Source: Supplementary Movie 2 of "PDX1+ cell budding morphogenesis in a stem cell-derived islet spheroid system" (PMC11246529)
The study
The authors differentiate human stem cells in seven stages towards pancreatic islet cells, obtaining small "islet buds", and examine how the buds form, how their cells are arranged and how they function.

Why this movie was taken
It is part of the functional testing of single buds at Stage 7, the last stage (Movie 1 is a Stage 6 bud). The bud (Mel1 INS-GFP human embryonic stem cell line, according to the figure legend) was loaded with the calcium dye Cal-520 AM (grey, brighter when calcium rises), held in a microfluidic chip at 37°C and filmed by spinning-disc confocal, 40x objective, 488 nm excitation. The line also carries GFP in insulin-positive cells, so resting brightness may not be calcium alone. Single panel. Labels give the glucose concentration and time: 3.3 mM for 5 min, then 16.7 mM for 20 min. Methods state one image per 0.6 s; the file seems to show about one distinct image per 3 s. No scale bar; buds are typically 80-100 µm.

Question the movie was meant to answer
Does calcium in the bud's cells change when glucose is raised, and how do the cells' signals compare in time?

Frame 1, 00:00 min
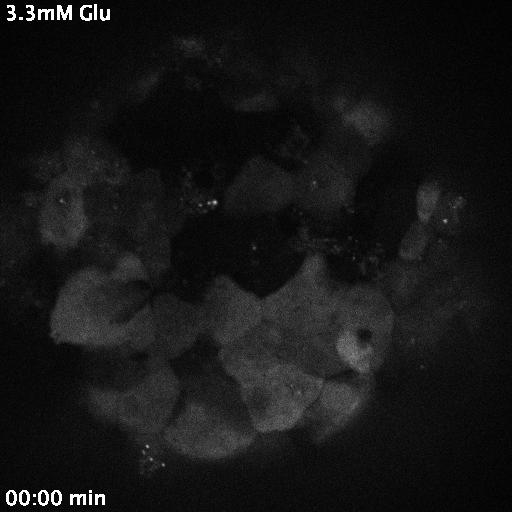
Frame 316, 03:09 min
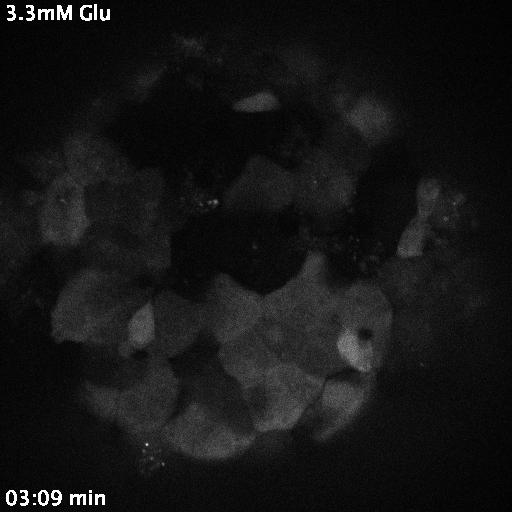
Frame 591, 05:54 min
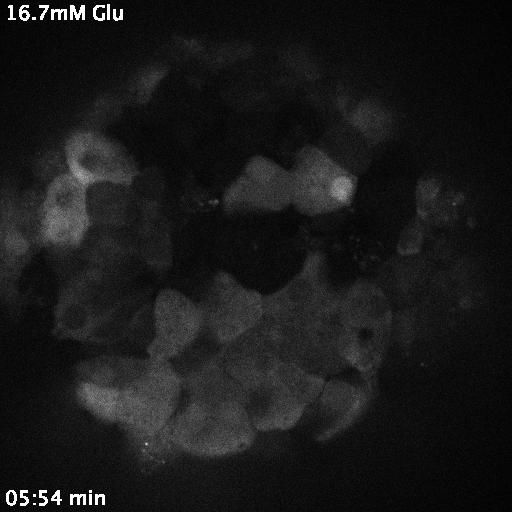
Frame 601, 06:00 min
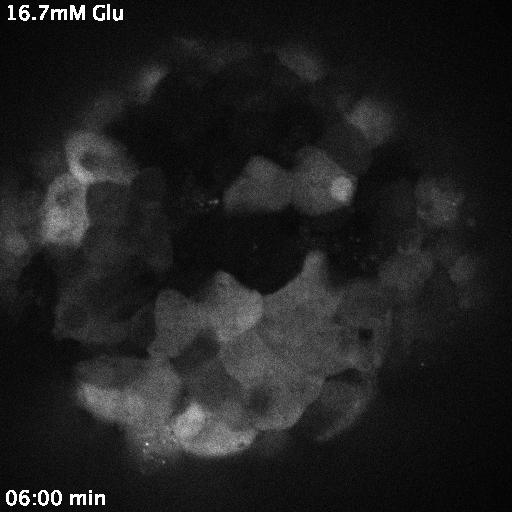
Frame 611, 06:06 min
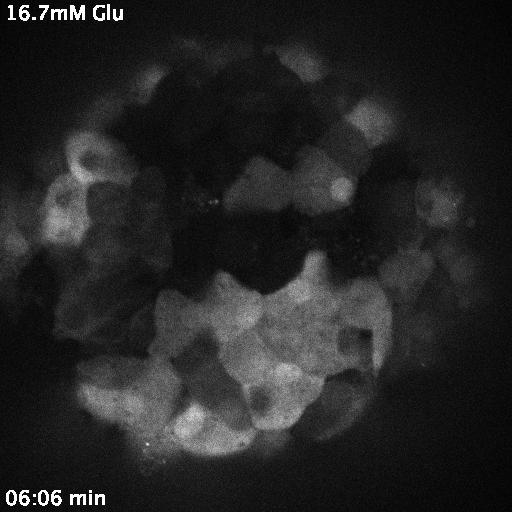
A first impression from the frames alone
One cell runs opposite to the sheet it touches: active at low glucose, low through the plateau, back as the sheet collapses. Seen: the cell is among the brightest at 00:00-03:09, low by 04:15, a dark patch among bright neighbours from 06:06 to about 22:00, and visibly brighter than its surroundings again at 24:15-24:57. Note 20 measured a rise of about a tenth at the end, so the return is more than loss of contrast. Two features are unexplained: it quietened before the labelled switch, and it came back while the label still read high glucose, so its state follows the sheet's activity better than the glucose label. Inference: an alpha- or delta-like cell held down by beta-like neighbours, or an uncoupled immature cell. The first quiet period before the switch weakens simple inhibition by the sheet.

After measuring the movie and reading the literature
A low-glucose-active cell, not clearly opposed to its neighbours
In a lab-grown human islet bud, one cell (1 of 12 seen firing at low sugar) went quiet before sugar was raised, stayed quiet while its neighbours were active, and slowly brightened a little from shortly before they faded, so it looks more like an independent cell than one its neighbours switch off.

The crescent-shaped cell beside the vacuole is real, and most of what the first reader saw is in the pixels. The claim that it runs opposite to the sheet is not established: it rests on one cell, one sheet rise and one collapse, without staining, blockers or repeated glucose steps.

At 3.3 mM glucose the cell bursts, with a signal more than twice the sheet's (113 against 47.5 grey levels). It runs down over four minutes and is near its quiet level before glucose changes at 5:00. The sheet rises at about 5:54, so neither high glucose nor the sheet's rise explains that first silence.

When the sheet rises, the cell does not fall. Its raw signal steps up about 10 levels, like the vacuole's 11. Minus the vacuole, it sits at 50.1 before and 51.1 after. In the plateau it never moves against the sheet: the correlation is positive, even after correction (0.55). The dark patch is mostly a quiet cell among cells that brightened. A second correction gives a lower plateau (about 42), so a modest fall remains possible.

The late rise survives: 11-15% raw, 21-41% corrected, in four of six tiles clearly above 63 controls. It bends upward at about 20-21 minutes, before the sheet bends down at 22.1. Yet its steepest part follows the collapse, which counts against full independence. It stays far below early brightness, and no bursts larger than about a fifth to a third of the early ones are seen. One optical plane cannot exclude a depth or health change.

Eleven other cells or active regions fire at low glucose. Together they went quieter just after 5:00, before the sheet rose (active fraction 0.30 to 0.06), suggesting glucose itself. In the plateau 5 of 11 kept firing and 6 of 11 were almost silent; of those six, none clearly resumed at the end. So the sheet's activity does not silence all of them, and its failure did not release those that were silent. The Stage 6 movie gave no clear counterpart and has no plateau.

The best reading, at about 55%, is an uncoupled low-glucose-active cell, perhaps alpha-like or bi-hormonal; that identity is inferred. Inverse cells that stain for glucagon are known in mouse and human islets (PMC4390334), and stem-cell islets contain low-glucose oscillators (PMC9287162). The source paper groups Stage 7 cells as generally synchronised; Fig. 3e contains a few discordant grey traces it does not discuss, and Supplementary Fig. 10 shows no calcium. What remains new is small: the early quieting and late ramp of a single cell.

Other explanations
1. Inhibition by the sheet (paracrine or electrical), about 10%. For: crescent and 6 of 11 others quiet in the plateau; ramp steepest after collapse; lower plateau with one correction. Against: quiet before the switch; ramp starts before the collapse; 5 of 11 keep firing; of the 6 silenced, 0 clearly resumed at 23-25 min (one had a single event, active fraction 0.05).
2. Direct suppression by glucose, about 20%. For: the 11 others together fell from 0.30 active (lowest 0.8-min window 0.19) to 0.06 in 5.05-5.85 min, before the sheet rose, with 5 of 11 fully silent there and 1 (cell 6) still at 0.38... counted per cell, 6 of 11 at 0, 5 at 0.06-0.38. Against: the crescent fell earlier; 5 of 11 resumed in high glucose. A general signal dip at that time may lower detection. Late perfusion failure is not testable.
3. Run-down, light or dye effects early, about 15%. For: steady early decline. Against: bursts ride on it and the sheet lost only about 8% in that time (47.5 to 43.6).
4. The late rise alone is depth, shape or health change, not calcium: about 25% for that part. For: smooth, no detected bursts, smaller area, image structure match falls from 0.98 to 0.86, debris nearby brightens. Against: lateral shift after 20 min is about 0.5 px and shifted ROIs rise too.
5. Noise or video artefact, under 2%: no duplicated frames among those kept.

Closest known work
Nearest: PMC4390334 (opened). Stained mouse and human islets: cells not responding to high glucose showed an inverse trace, active at low glucose, and were GCG+. Same: an inverse-looking cell beside responding cells. Differs: primary islets, identity proven, repeated steps. Left as new: only the quieting before the switch and the slow late rise under high glucose, in one unstained cell.
PMC9287162 (opened): in stem-cell islets a subset oscillates in low glucose with little change in high glucose. Same material and heterogeneity; no link to neighbours' collapse in the passages read.
PMC3471958 (opened): mouse alpha cells oscillate at low glucose and glucose does not act by reducing their calcium.
PMC13423930 (opened): somatostatin inhibits mouse alpha-cell calcium via SSTR2; some delta cells depolarise independently below the beta-cell threshold. Makes rivals plausible, not tested here.
PMC13654763 (opened): stem-cell alpha cells can release more glucagon at low glucose; secretion only.

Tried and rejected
A fixed ROI hides the late rise (58.7 at 20-22 to 57.3 at the end); tracked and outline ROIs used instead. The fluctuation-based correction can make control tiles appear to rise by up to about 10, so raw and vacuole-corrected values are preferred. Tested whether low-glucose-active cells return as a class at the collapse: 10% of their pixels rise late (0.8% elsewhere), but summed events are 7.5/min at 23-25 against 28 at 0-5 min; rejected. Crescent activity did not follow the other eleven (r -0.27 to 0.09). Cross-correlation, break-point and detector-sensitivity tests were added. The early correlation with the sheet was positive at lag 0 (0.4) and -0.45 at a 30 s lag, the edge of the range, in only 4 min of data; not interpreted. Vacuole area is unusable early because its reference moves with the cell.

